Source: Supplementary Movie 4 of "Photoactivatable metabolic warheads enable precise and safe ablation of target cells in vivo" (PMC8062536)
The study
The authors make small light-activated compounds (photosensitizers) attached to metabolites such as amino acids or glucose. Under visible light they produce singlet oxygen. One, compound 15, is a glucose derivative tested against human glioblastoma cells in culture and grafted into zebrafish larvae.

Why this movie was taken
It is part of the checks for side effects in the fish. It shows a representative larva, 3 days post-fertilization, after treatment with compound 15 (in the paper, 6 pg per embryo injected) and visible light (37 J per square cm). Supplementary Movie 3 is the untreated counterpart. The larva was anaesthetised with MS222 and mounted sideways in 3% methylcellulose. Single greyscale panel from a Hamamatsu camera, apparently transmitted light; no fluorescent marker is mentioned. Recorded at 40 frames per second; 400 frames, so about 10 s if every frame is kept. No clock, labels or scale bar. Whether this larva carried grafted tumour cells is not stated.

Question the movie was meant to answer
What does the heartbeat look like in a larva after compound 15 and light, for comparison with an untreated larva?

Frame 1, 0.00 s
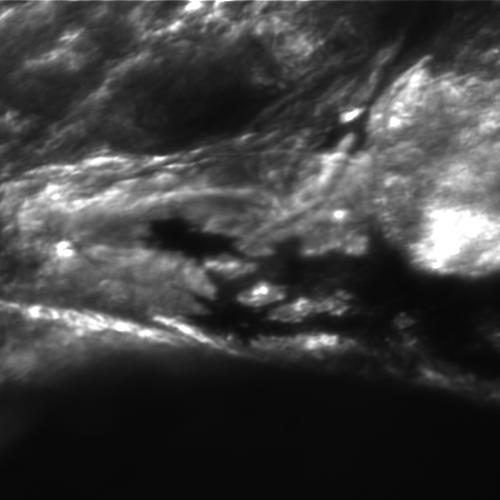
The system is the heart of a 3-day zebrafish larva, a two-chambered pump just under the throat, at the front of the yolk. Normally, pacemaker cells where the veins enter trigger a wave of excitation through the atrium. It pauses at the atrioventricular canal, then spreads through the ventricle, which ejects blood into the bulbus arteriosus. Unanaesthetised larvae of this age usually beat about two to three times a second; MS222, a sodium-channel blocker, can slow this. Skin diffusion supplies most of their oxygen, so survival alone would not prove a healthy heart.

The experiment asks whether compound 15 plus light disturbs this pump. Singlet oxygen travels very little before reacting, so cardiac injury would probably require the compound in or near heart tissue, where oxidised membranes or channels could alter rate, rhythm or contraction.

Here the larva's tissues are intact at this resolution. Pale, layered tissue in the close-up probably includes the heart and pericardial wall, bounded below by a thin, bright sheet, but I cannot assign atrium and ventricle. The irregular dark patches are probably melanophores, whose melanin absorbs light and hides tissue behind them. One frame cannot reveal beating or cardiac phase; wall motion must establish both.

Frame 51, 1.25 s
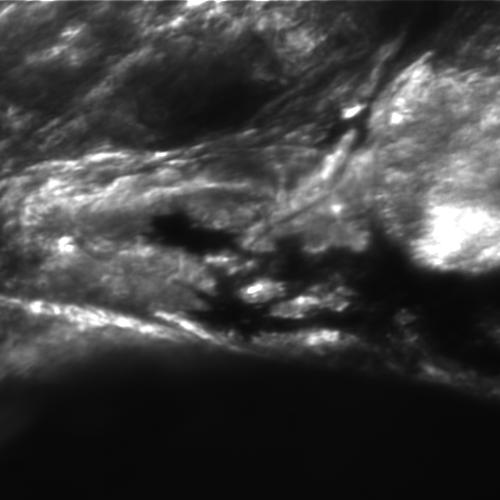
The heart is beating: three contractions begin near 0.34, 0.77 and 1.20 s, about 0.43 s apart or 2.3 per second. This is within the usual range for the age, so pacemaking and excitation-contraction coupling still work after compound 15 and light. The pigment cells and the thin sheet near the yolk barely move, so this is local cardiac motion rather than body twitching.

Each beat is a continuous cycle with one very fast step. A compartment above the oblique wall slowly fills with grains, probably erythrocytes. Then its contents blur and clear within about 0.05 s, leaving the long walls and an upright fold sharp, and grains appear beside the upper pigment patch instead. The curved wall above that patch is pushed outward at the same moment, then moves inward over about 0.2 s. About 0.09 s after the fast step, a thin curved line below the patch bulges toward the yolk and the space behind it fills with streaks, as fast-moving blood would. It then recoils slowly.

This order suggests blood passing from one compartment to the next, perhaps atrium, ventricle and outflow, but I see no valve and cannot prove the identities.

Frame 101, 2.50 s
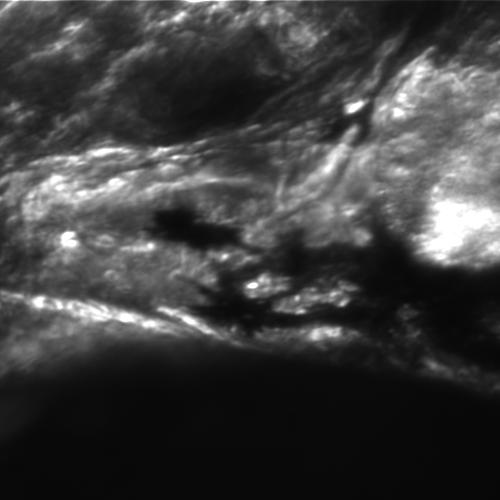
The heart contracts three more times, near 1.62, 2.04 and 2.48 s, without a pause or dropped beat. That makes six contractions, with intervals of 0.42 to 0.44 s, or about 2.3 per second. A steady pacemaker is the simplest reading.

Granular material, probably erythrocytes, alternates between two places. It lies above the oblique wall at 1.45, 1.87 and 2.30 s, while that compartment refills. Just after each fast step that space clears and rounded grains show next to the upper pigment patch, under the outward-pushed curved wall. Blood passing from one chamber to the next explains this better than walls moving through focus alone, because one space clears as the other fills.

The thin curved line below the patch bulges once after every contraction, about 0.09 s later each time. Every compartment therefore cycles once per beat. If they are successive chambers, this argues against 2:1 atrioventricular block, which some cardiotoxic drugs cause in 3-day zebrafish (PMC12785441). Stroke volume and contractile strength remain unmeasured.

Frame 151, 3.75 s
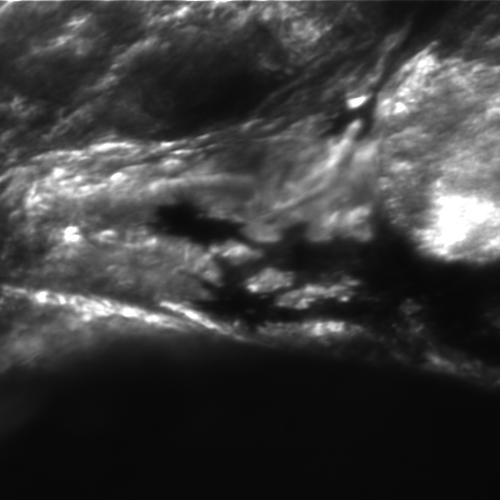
The heart contracts near 2.91 and 3.32 s, and a ninth contraction is just under way at 3.75 s, so the rate is still about 2.3 per second with no missed beat. Granular material refills the space above the oblique wall at 2.70, 3.12 and 3.55 s, and each time is expelled in the next fast step.

The heart is caught in that fast step at 3.32 and 3.75 s: grains and wall smear together, while the oblique wall and pigment edges stay fairly sharp. Only tissue moving far within a few hundredths of a second would blur so locally, so this marks the compartment emptying. The fine upright fold, seen at 2.50 and 2.92 s, is sharp again just after 3.32 s, once the fast movement is over. Its absence at 3.32 s is therefore a matter of phase, not a change in the heart.

The intervals, 0.42 to 0.44 s, differ by no more than the measurement allows. I see neither arrhythmia nor a weaker contraction.

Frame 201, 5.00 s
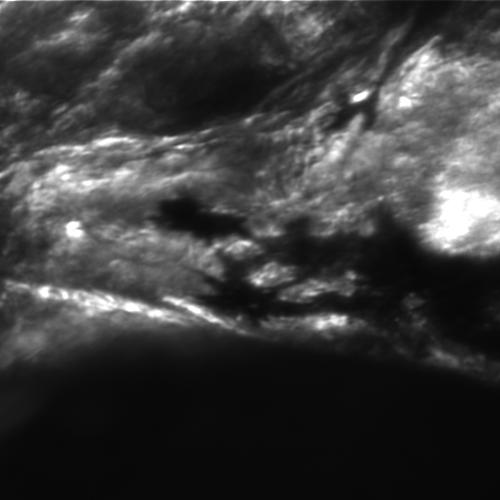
The heart carries through the contraction that began near 3.76 s and contracts again near 4.20 and 4.65 s. That is eleven contractions so far, still about 2.3 per second with no visible pause; the 0.45 s interval between the last two is longer than the rest by about one frame, too little to call arrhythmia.

Two different states look folded and must not be confused. Just after each fast step, at about 3.80, 4.22 and 4.68 s, a single upright fold stands beside the emptied compartment. Before the next step, at 4.57 and 5.00 s, the same compartment is full of crisp grains in upright bands, probably erythrocytes gathered while it refills. The smear at 3.75 and 4.17 s lies between the two, when the compartment empties.

Tissue between the upper pigment patch and the thin sheet also beats: the thin curved line there bulges toward the yolk after every fast step and eases back before the next. Fast distension with slow recoil would suit an elastic outflow such as the bulbus arteriosus, though a contractile chamber could also do this. By 5.00 s the sheet and pigment cells have shifted together, so that displacement is whole-body or mount drift.

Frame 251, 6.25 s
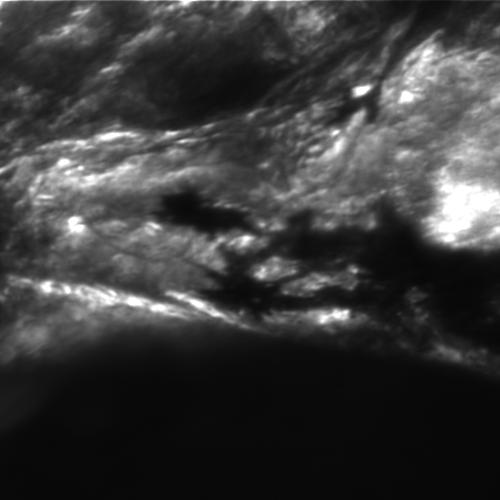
The heart contracts three more times, near 5.08, 5.52 and 5.94 s, making fourteen, still about 2.3 per second and without a pause. The intervals are 0.43 to 0.44 s, so the pacemaker is even to within the timing of single frames.

At 5.20, 5.62 and 6.05 s, each about 0.1 s after a fast step, a long curved wall stands out above the upper pigment patch, moving inward, and the tissue beside it looks smooth. At the same time the thin line below the patch has bulged out over streaked material, probably fast-moving blood. If the curved wall bounds the ventricle, this is its contraction, with blood passing into the next compartment. Later in the beat the curved wall blurs and grains, probably erythrocytes, refill the space above the oblique wall.

The wall's inward excursion is at least as large as in the first beats. That gives no sign of weakening, although a drifting focus could change its apparent size. Repeatable contraction is what complete calcium release and reuptake in each beat would produce, though nothing here reports calcium.

Sheet, pigment cells and surrounding tissue continue their slow common drift, independent of the beat.

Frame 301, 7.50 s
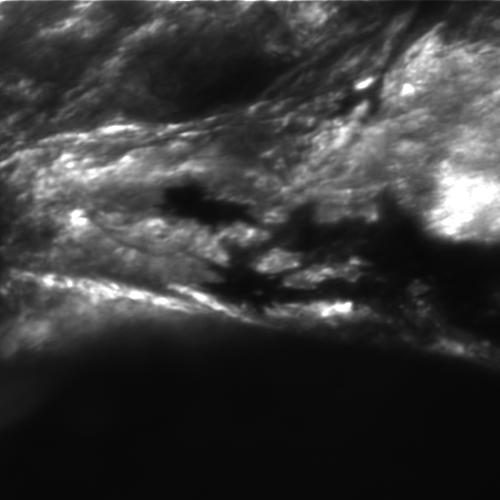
The heart contracts three more times, near 6.37, 6.80 and 7.23 s, making seventeen at about 2.3 per second without a visible pause. The curved wall above the upper pigment patch sharpens at 6.45, 6.88 and 7.30 s, together with the oblique wall beside it. Both are then in the same stage, just after the compartment above the oblique wall has emptied and as the curved wall starts inward. They fade as that compartment refills with grains, probably erythrocytes.

The intervals are 0.43 to 0.44 s, and the fast step, the curved wall's inward stroke and the bulge of the thin line keep the same order in every beat. Without a visible valve I cannot name the chambers, but no compartment skips a beat, so 2:1 block between them is unlikely.

Below the upper pigment patch, the thin curved line is still bulged at 7.50 s, and grains between it and the patch creep along as the line recoils. These are probably blood cells behind a heart or outflow wall. The common drift of sheet and pigment cells continues.

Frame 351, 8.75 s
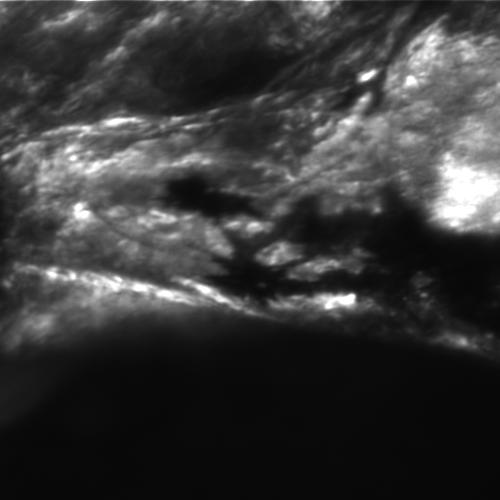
The heart contracts three more times, near 7.67, 8.09 and 8.54 s, making twenty with no visible pause. At 7.70, 8.12 and 8.55 s, just after each fast step, the curved wall and the oblique wall are sharp with the upright fold between them, so the cardiac tissue still deforms in a repeatable way. The fold stands between the compartment that has just cleared and the one beside the pigment patch that has just received grains. That position would suit the atrioventricular canal, but I see no leaflets, so this is a guess.

Refilling follows each time. Grains, probably erythrocytes, lie along the oblique wall at 7.92 s; at 8.32 and 8.75 s, slightly earlier in the beat, they are fewer, a darker space lies nearby and thin wall-like lines converge on a point at its lower end.

The intervals are 0.43 to 0.44 s, so these views differ because they fall at different points of an even beat. Contraction is not weakening: the curved wall's inward stroke is as large as before. The pigment cells and sheet continue their shared drift.

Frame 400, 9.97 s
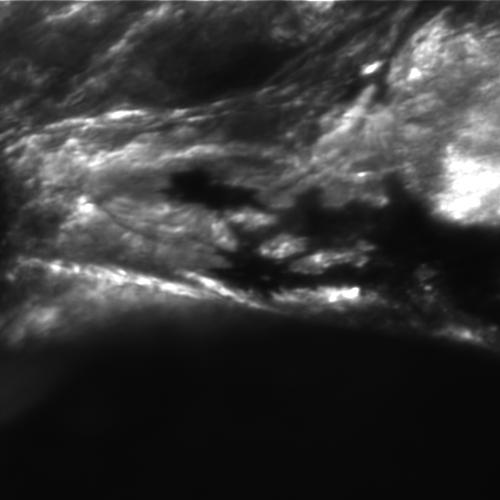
The heart contracts three more times, near 8.98, 9.40 and 9.83 s, making 23 contractions in 10 s with no visible pause, so its pacemaker and contractile machinery work throughout. Intervals over the whole run average 0.43 s, or 2.3 beats per second, and vary by little more than the timing of a single frame.

Thin oblique lines return beside a darker space at 8.75, 9.15, 9.57 and 9.97 s, between about 0.14 and 0.21 s after a fast step, when the compartment above the oblique wall is beginning to refill. This recurrence suggests real folds or walls, though I still cannot identify the atrioventricular canal. The same tissue is smooth and streaked at 8.95 s, when the fast step has just begun, and holds separate bright grains, probably erythrocytes, in a loose upright band at 9.35 and 9.78 s, just before it. Filling, then rapid emptying, explains the difference.

The common drift of pigment cells and sheet continues. For this one larva, the movie argues against cardiac arrest, dropped beats or gross rhythm failure after compound 15 and light. Stroke volume and chamber identity remain unresolved.

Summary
The larval heart is a two-chambered pump. Normally, pacemaker cells at its venous inlet start a wave that contracts the atrium and then, after a delay, the ventricle. In this larva 23 contractions followed one another from 0 to 9.97 s, on average 0.43 s apart, or 2.3 per second, with no pause or dropped beat. Intervals varied by little more than the timing of a single frame.

Each beat kept one order. A compartment above the oblique wall filled slowly with grains, probably erythrocytes, then emptied within about 0.05 s. Grains then appeared beside the upper pigment patch and the curved wall there was pushed outward, before moving inward over about 0.2 s. About 0.09 s after the fast step, a thin line nearer the yolk bulged over streaked material and then recoiled slowly. Atrium, ventricle and outflow would fit this order, but I saw no valve and cannot prove it. Upright banded grains just before contraction (5.00 s), smear during it (3.75 s) and a single upright fold just after it (2.50 s) are stages of one beat. Pigment cells and the sheet near the yolk drifted together, independently of the beat.

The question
The movie answers partly. After compound 15 and light, this larva's heart beats evenly at 2.3 per second (about 139 per minute), without arrest or gross irregularity. That is close to the 135 per minute reported for tricaine-treated larvae of about this age at room temperature (PMC13498993). Every compartment cycled once per beat, which makes 2:1 block, seen with some cardiotoxic drugs (PMC12785441), unlikely.

The untreated larva of the companion movie also beats steadily, but more slowly, at about 1.8 per second (0.55 s per beat). The treated heart is therefore not slowed relative to it. One larva per condition cannot show whether the difference comes from treatment, temperature, anaesthetic or the individual. The two are also seen in different views, so size and strength of contraction cannot be compared, and stroke volume was not measured.

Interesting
First, the delay of about 0.09 s between the fast emptying and the bulge of the thin line stayed nearly constant as far as I could follow it, to about 9 s. If it reflects conduction between chambers, conduction was stable. Fast distension and slow recoil would also suit the bulbus arteriosus, which in fish works as an elastic reservoir (PMC8596013). Confidence in the timing is high, in the identities low. Labelled myocardium and valves, filmed at a higher frame rate, would settle it.

Second, melanophores lie over or beside the beating tissue. Their melanin might shade parts of the heart during illumination and so lessen photosensitizer damage there. Their position is fairly clear; the protection is a guess. Comparing pigmented with pigment-free larvae at the same light dose, using a singlet-oxygen probe, would test it.

Third, I see no large clear space around the heart, as pericardial oedema, a common sign of cardiac injury, would often produce. Confidence is low because the pericardial boundary is uncertain: the plain strip between the thin line and the sheet might be pericardial space. Wider side views, with pericardial area measured over following days, would test for delayed injury.

